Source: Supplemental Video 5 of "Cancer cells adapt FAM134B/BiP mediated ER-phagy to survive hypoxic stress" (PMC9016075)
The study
The authors expose cultured human MCF-7 breast cancer cells to hypoxia, either in 1% oxygen or chemically with cobalt chloride (CoCl2, 500 µM), and test how the ER and autophagy respond.

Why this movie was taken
It belongs to the live imaging of ER and autophagosomes. Cells were transiently transfected with two plasmids: mCherry-ER-3 (calreticulin-KDEL, an ER marker; red) and GFP-WIPI-1 (used as an autophagosome marker; green). Expression can differ between cells. The text cites Videos 5 and 6 together for CoCl2-treated cells, but the captions give no conditions, so it is not certain whether this file shows treated cells or an untreated control. It is a single two-colour overlay without labels, clock or scale bar. The methods give one image every 20 min for 24 h on a Leica confocal or THUNDER microscope; this file has only 26 frames, so its true interval and duration are uncertain.

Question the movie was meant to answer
How are the WIPI-1 signal and the ER marker distributed in these cells over time, and does their relation to each other change?

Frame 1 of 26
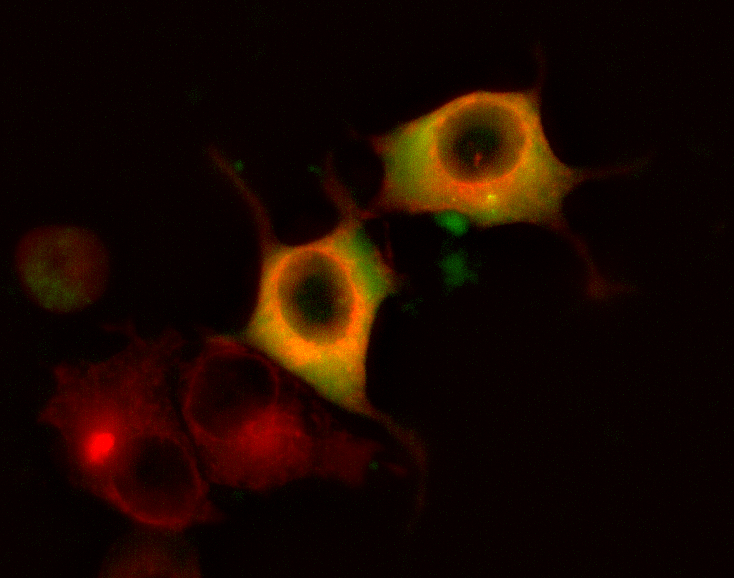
These MCF-7 cells carry two reporters for linked systems: mCherry with a calreticulin signal and KDEL retrieval sequence marks the ER lumen, where proteins fold, and GFP-WIPI-1 reports PI3P-rich membranes, above all those of early autophagy. From other work, WIPI-1 is largely cytosolic in fed cells. When PI3P is made at ER-associated sites, WIPI-1 gathers into puncta where autophagosomes form, but it also stays on finished autophagosomes (PMC3543385) and works on endosomes and lysosomes (PMC13399975), so a punctum alone does not prove a new autophagosome. Hypoxia or CoCl2, which stabilises HIF, can stress the ER and induce autophagy, so the movie asks whether WIPI-1 leaves its diffuse pool and how the ER changes with it; whether these cells are treated is unknown.

At the start, autophagosome formation looks limited. In the two co-expressing cells WIPI-1 is mostly diffuse and largely excluded from the nucleus, with only a few puncta beneath the upper cell's nucleus. The ER outlines both nuclear envelopes and is densest around them, while WIPI-1 dominates in peripheral cytoplasm with less ER. Their overlap therefore mostly reflects shared cytoplasm at this resolution, not proven contact. Both cells are spread, with thin processes. Two neighbours show essentially only the ER marker, one with a compact bright accumulation beside its nucleus, possibly condensed ER or overexpressed protein. A rounded cell to one side is poorly attached, perhaps stressed, dying or dividing.

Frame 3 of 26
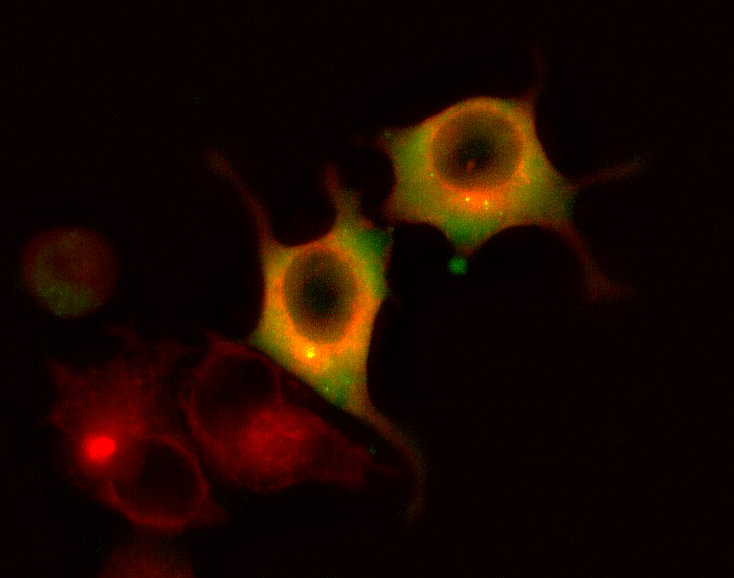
Both co-expressing cells now gather a little more WIPI-1 into puncta, consistent with local PI3P production and early autophagosome formation. The lower cell, which had no clear punctum at the start, shows small ones beside its nucleus and then a brighter one. The upper cell has two sharp puncta plus fainter ones, mostly in the ER-dense zone beneath its nucleus. That position fits assembly at ER-associated sites, though most WIPI-1 remains diffuse, and a slight focus shift could also sharpen puncta.

The upper cell also pushes out a tapered protrusion, filled with WIPI-1-bearing cytosol but poor in ER. The lower cell's side facing it has a similar ER-poor margin, so cytosol probably enters these edges ahead of the ER. The WIPI-1-channel bodies outside the upper cell shrink to one at the protrusion's tip; they could be cell fragments or autofluorescent material, and uptake is not shown.

The ER otherwise keeps its perinuclear arrangement, and the neighbour's bright accumulation persists.

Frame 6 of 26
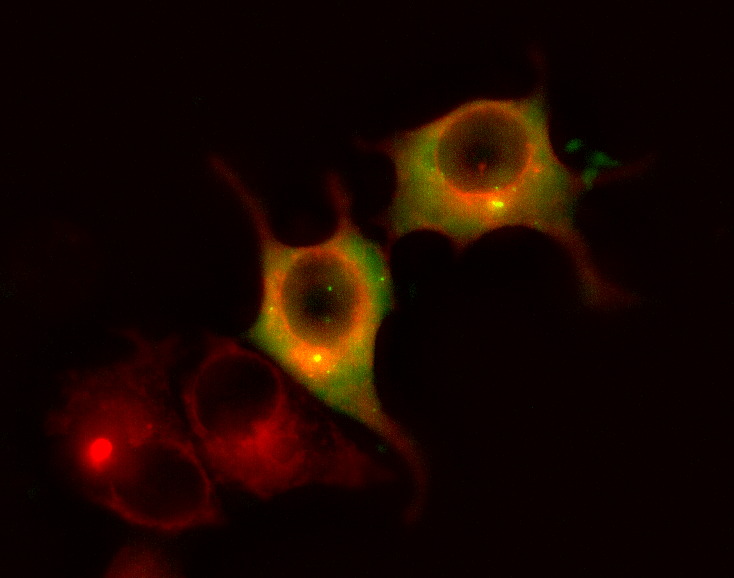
The upper cell is concentrating WIPI-1 at a focal site in its ER-dense zone. Its separate puncta give way to a juxtanuclear cluster, then to a compact bright body, while scattered peripheral puncta appear and mostly fade. This fits continued PI3P-dependent recruitment, with structures probably converging or enlarging there. Close ER overlap suits ER-associated assembly but does not prove contact, and fusion or completed autophagosomes cannot be read from this marker.

The lower cell's punctum fades and a bright one returns in nearly the same place, suggesting turnover or movement through focus. New puncta over its nucleus probably lie in cytoplasm above or below it. Most WIPI-1 remains diffuse, and the ER keeps its perinuclear layout.

The upper cell's protrusion proves transient, retracting to a small point. The body at its tip disappears and similar material shows up elsewhere outside the cell, favouring drifting debris over uptake. The rounded cell, whose WIPI-1 signal was already falling, abruptly loses nearly all of both reporters within one frame, while a very faint disc of ER marker remains in its place. It may have burst and leaked its contents, or lifted away out of focus; the faint disc means clean detachment is not established.

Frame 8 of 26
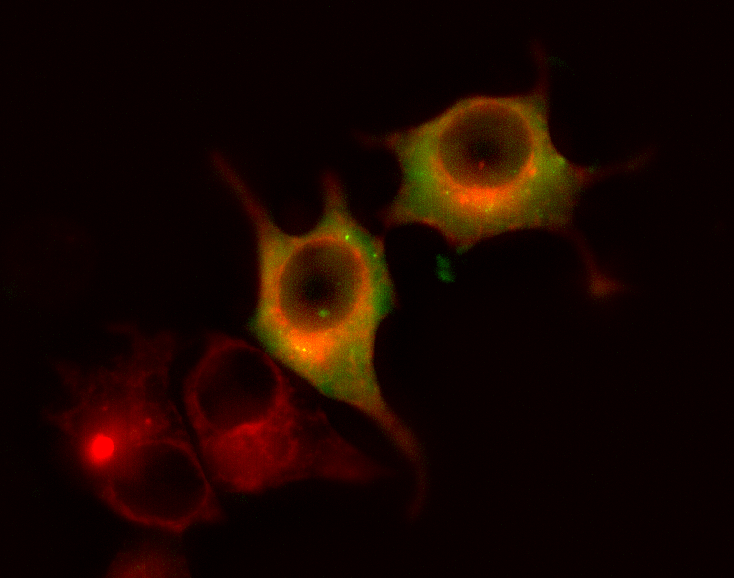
Both co-expressing cells lose their brightest WIPI-1 foci, so sites of WIPI-1 recruitment here look transient rather than steadily accumulating. The upper cell's compact juxtanuclear body first resolves into a cluster of small puncta, then leaves only faint ones; the WIPI-1 gathered at that site falls to about a third of its peak. The lower cell's bright punctum disappears, and smaller puncta then appear in the same ER-dense zone. WIPI-1 probably dissociates as PI3P is turned over and is recruited afresh elsewhere, though movement through focus could contribute; loss of puncta does not prove that autophagosomes matured. In other cells the sites where autophagosomes form last only a few minutes (PMC8520732), so if frames are 20 min apart, puncta in successive frames may be different structures.

The lower cell also shows puncta in its ER-poorer margin, so not all sites lie in the densest ER. A blurred spot over its nucleus persists, probably out-of-focus cytoplasm. Diffuse WIPI-1 remains dominant, though it is already dimmer in both cells than at the start. The ER beneath both nuclei stands out slightly more against it, without clear reorganisation.

The upper cell's lower process thins to an ER-containing terminal knob, suggesting partial retraction with the tip still attached.

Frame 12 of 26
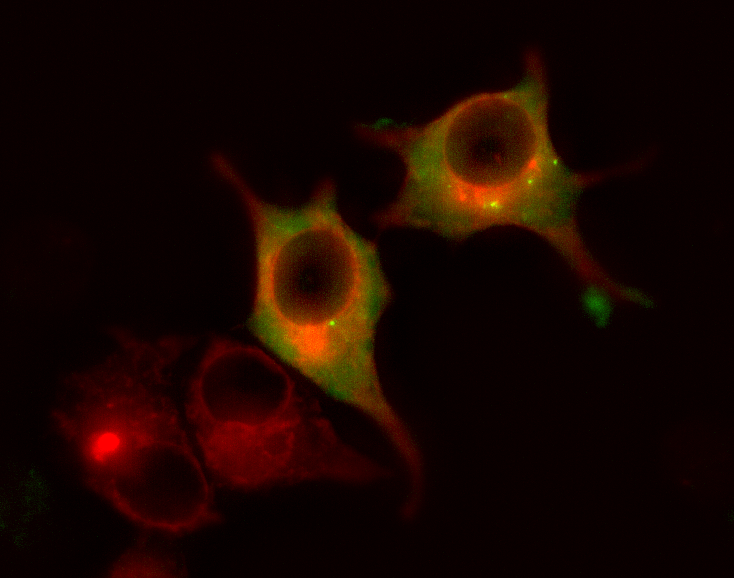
The upper cell gathers WIPI-1 a second time in the ER-dense zone beneath its nucleus. A faint cluster brightens into a compact body, more puncta briefly join it along the ER and in ER-poorer cytoplasm, and then the body shrinks to a small group with scattered foci. Repeated build-up in this region suggests a favoured site for PI3P-dependent recruitment, with episodic rather than steadily rising early autophagy, though clustering of existing structures could contribute.

The same cell condenses some ER marker into a compact body at one edge of its nuclear envelope. It carries almost no WIPI-1, so it is probably an ER subdomain or ER material in another compartment rather than an early autophagosome.

In the lower cell, the blurred spot over the nucleus appears to shift to the nuclear rim and sharpen. This supports its lying in cytoplasm above or below the nucleus. It then persists as the other puncta fade, so foci probably differ in lifetime.

Diffuse WIPI-1 and perinuclear ER still dominate. One neighbour's bright ER-marker accumulation becomes lobed. The other's ER now clearly rings a round, ER-poor body that was already faintly visible earlier, so it is a lasting structure, probably a vacuole. The upper cell's lower process broadens again, so its earlier thinning was not lasting retraction.

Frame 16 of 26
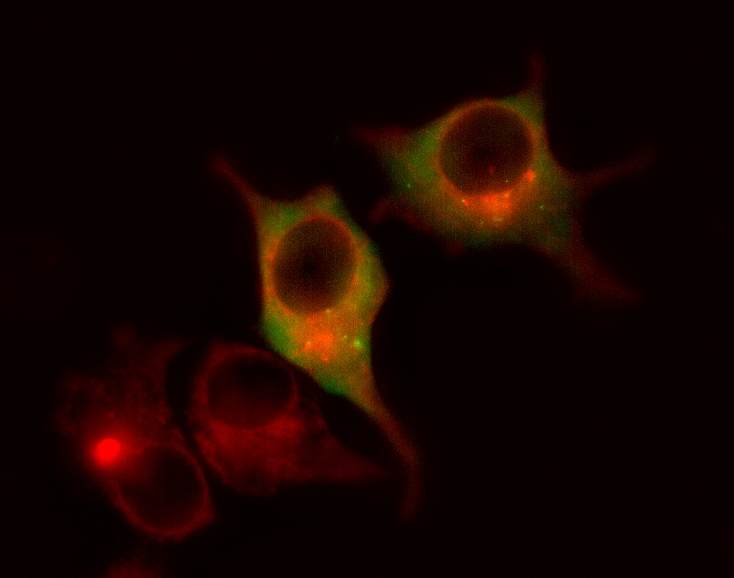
Both co-expressing cells produce another short burst of WIPI-1 puncta, more widespread than before, then lose most of it, which strengthens the case for episodic recruitment. The lower cell first replaces its nuclear-rim focus with several puncta in and around the dense ER. The upper cell scatters foci toward its margin, then gathers WIPI-1 beneath its nucleus for a third time, into a body as bright as the second. Both cells fade within the same frame. ER detail stays equally sharp, so focus is probably not the whole cause and a shared cue is possible, but one coincidence cannot show it. The lower cell soon regains a bright focus beside its dense ER, probably by new recruitment.

Diffuse WIPI-1 has fallen gradually since the start, by nearly half in the upper cell and roughly a quarter in the lower. The ER marker dims too, so bleaching probably contributes, along with changes in cell thickness or real loss. The upper cell's compact ER-marker body persists and a second one becomes distinct at its nuclear rim, while the lower cell's juxtanuclear ER becomes granular. Because mCherry resists acid, such grains could be ER cargo in lysosomes, but ER subdomains would look similar.

The WIPI-1-channel material outside the cells changes shape, moves and vanishes, again favouring drifting debris. The neighbour's ER ring fades after many frames, so the vacuole-like body was lost or left focus.

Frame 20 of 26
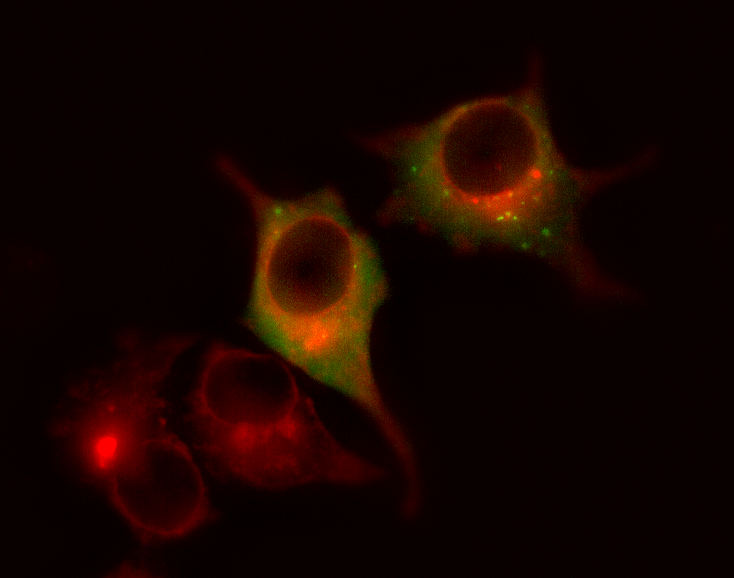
The two co-expressing cells now diverge, which weakens my earlier suggestion of a shared cue: WIPI-1 recruitment seems to be set within each cell. The upper cell gathers WIPI-1 beneath its nucleus a fourth time, into a compact bright body that breaks up into small puncta. It ends with many foci, some at the edge of the dense ER and others in ER-poor peripheral cytoplasm. Its diffuse WIPI-1 stays weak, but the puncta hold no more WIPI-1 than in earlier bursts and the dimming was gradual, so recruitment into puncta is unlikely to have drained that pool; bleaching or protein loss fits better.

The lower cell loses the focus beside its dense ER, then briefly forms a bright pair on the opposite side of the nucleus, so its sites are not tied to the densest ER.

The upper cell's two ER-marker bodies at the nuclear rim become rounder and more distinct, and mostly lack matching WIPI-1. They could be lysosomal cargo or ER subdomains, but are probably not early autophagosomes. One WIPI-1-negative neighbour also gathers its ER marker into two clumps beneath its nucleus, so this change need not depend on WIPI-1 expression.

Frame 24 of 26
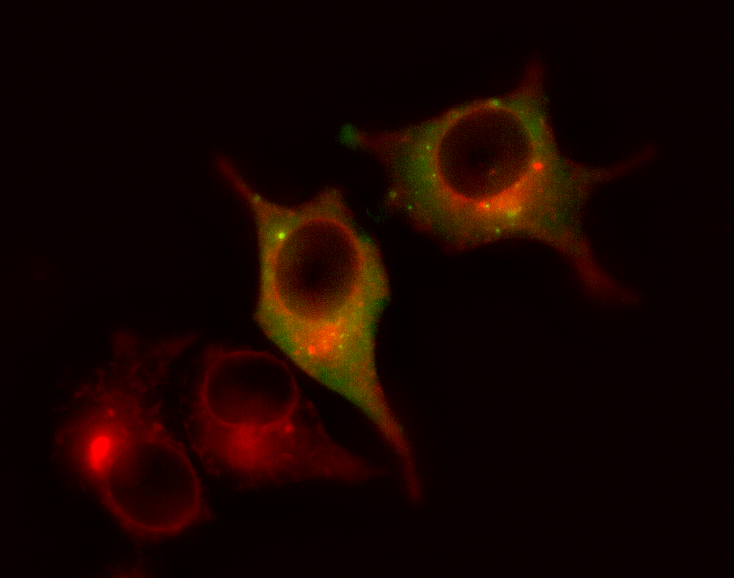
The upper cell gathers WIPI-1 in the ER-dense zone beneath its nucleus a fifth time. Its scattered foci thin out, a small focus brightens into a compact body, and that body loosens almost at once into a faint patch, with small puncta elsewhere. The gatherings have come about four or five frames apart, in one region that stays with the dense ER. That strengthens the case for a favoured recruitment site, though five events are too few to call a rhythm. Diffuse WIPI-1 stays level as foci come and go, which again argues against depletion into puncta.

The lower cell behaves differently: on the side of the nucleus away from its dense ER, one focus strengthens and persists where the bright pair briefly formed, while small puncta near the dense ER come and go. An ER-marker grain overlaps this focus in most frames, unlike the WIPI-1-poor grains in the upper cell. It could be a site taking in ER, a long-lived compartment such as an endosome, or a cluster of several structures; its fate cannot be read from WIPI-1.

The lower cell's juxtanuclear ER marker also becomes more granular. In the neighbour, one clump spreads back into a broad zone but the other remains a compact spot at the nuclear rim, so the clumping only partly reverses. The perinuclear ER layout otherwise holds.

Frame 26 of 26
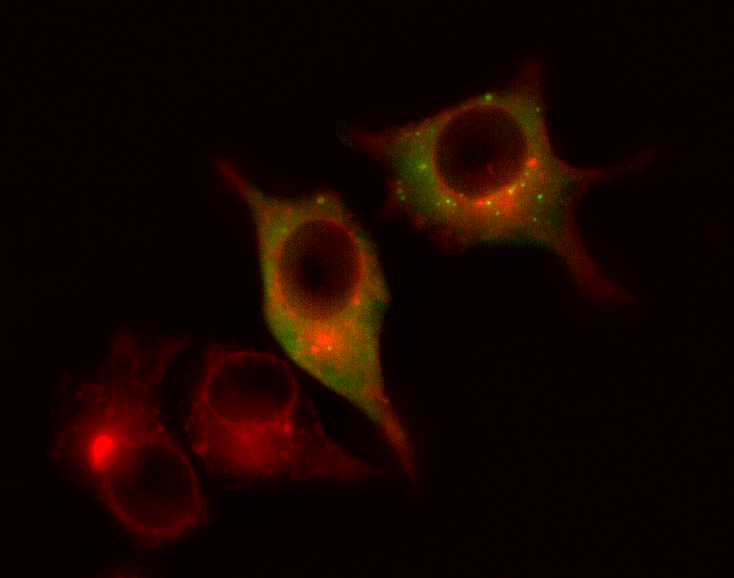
The two co-expressing cells end in opposite states, so WIPI-1 recruitment still appears to be set cell by cell. The upper cell follows its loose WIPI-1 patch first with a small group of foci, then with about 16 separate, sharp puncta along the nuclear side of its dense ER and out into ER-poor cytoplasm. Together they hold about as much WIPI-1 as its earlier bursts, now spread over more sites. A similar spread followed its fourth gathering, so compact bodies may be clusters that disperse, though new PI3P-dependent recruitment would look the same.

The lower cell's long-lived focus dims and then fades almost to background, as do most puncta near its dense ER, leaving one small punctum there and a weak focus at the cell margin. That site was therefore persistent but finite; release of WIPI-1, maturation or loss of focus could explain its end. Its juxtanuclear ER-marker grains briefly blend into one patch and then separate again, with the brightest grain present throughout, so its granularity largely persists.

Overall, WIPI-1 recruitment fluctuates around a largely stable perinuclear ER, with only intermittent overlap. Without known treatment, this cannot be attributed to hypoxic stress.

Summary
PI3P made at ER-associated sites recruits WIPI-1 from the cytosol to forming autophagosomes, so puncta suggest early autophagy, although WIPI-1 also sits on finished autophagosomes (PMC3543385) and endo-lysosomes (PMC13399975). In the two co-expressing MCF-7 cells, WIPI-1 begins mostly diffuse, with few puncta (frame 1). The upper cell then gathers it beneath the nucleus five times, peaking near frames 5, 10, 14, 18 and 23. Each compact body loosens or fades, and the cell ends with about 16 scattered puncta (frame 26). The lower cell forms shorter-lived foci, plus one on the far side of its nucleus that dominates from about frame 21 and has almost gone by frame 26. Both cells lose a burst together at frame 15, but overall their fluctuations are not clearly linked.

The ER stays wrapped around the nuclei and densest on one side. In the upper cell, compact ER-marker bodies appear at the nuclear rim from about frames 8–16 and persist. Diffuse WIPI-1 falls by nearly half in the upper cell and about a third in the lower, mostly before frame 18; the ER marker dims too, so bleaching probably contributes. At the stated 20-min interval the movie would span about 8 h, but its true timing is unknown.

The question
The movie answers this partly. WIPI-1 changes from mostly diffuse to intermittent puncta, while the ER keeps its perinuclear layout. Their relation fluctuates: bright bodies lie in the dense ER at each gathering, whereas by frames 20 and 26 the upper cell's puncta occupy both the edge of the dense ER and ER-poor cytoplasm. Punctate WIPI-1 is more widespread in that cell at the end, but holds no clearly larger total, and the lower cell shows no matching rise. There is no sign of a steady increase in overlap, and overlap here cannot establish contact. In the companion movie (Supplemental Video 6) a cell holds roughly a quarter of its WIPI-1 signal in bright structures at the start and over half by the end, against about a tenth throughout here. This would fit different treatments, but also different cells or expression levels, since neither movie's condition is stated. With two co-expressing cells and no flux measurement, the movie cannot show that hypoxic stress drives these changes or that autophagosomes mature.

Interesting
1. The upper cell gathers WIPI-1 at one juxtanuclear region five times, four to five frames apart. This could be a recruitment hub, an endosomal compartment, or transport of existing structures toward the centrosome. Recurrence is fairly certain; a true rhythm and its cause are not. Autophagosome-forming sites last only minutes in other cells (PMC8520732), so frames 20 min apart would miss most of their lives. Fast 3D imaging with PI3P, endosome and centrosome markers, with and without nocodazole or a VPS34 inhibitor, would separate these.

2. ER-marker bodies, mostly lacking WIPI-1, condense at the upper cell's nuclear rim and last to the end, whereas the lower cell's long-lived WIPI-1 focus overlaps an ER-marker grain in most of frames 21–25. The first may be ER cargo in lysosomes or ER subdomains; the second may be a site taking in ER. I have low confidence in all of these. LAMP1 co-imaging, a tandem ER-phagy reporter and bafilomycin would test them.

3. A neighbour without visible WIPI-1 keeps one compact ER-marker accumulation throughout (frames 1–26), changing shape only modestly. It could be condensed ER membrane or overexpressed protein that escapes clearance. Persistence is clear, identity is not. Electron microscopy, photobleaching recovery and an endogenous ER membrane marker would help.

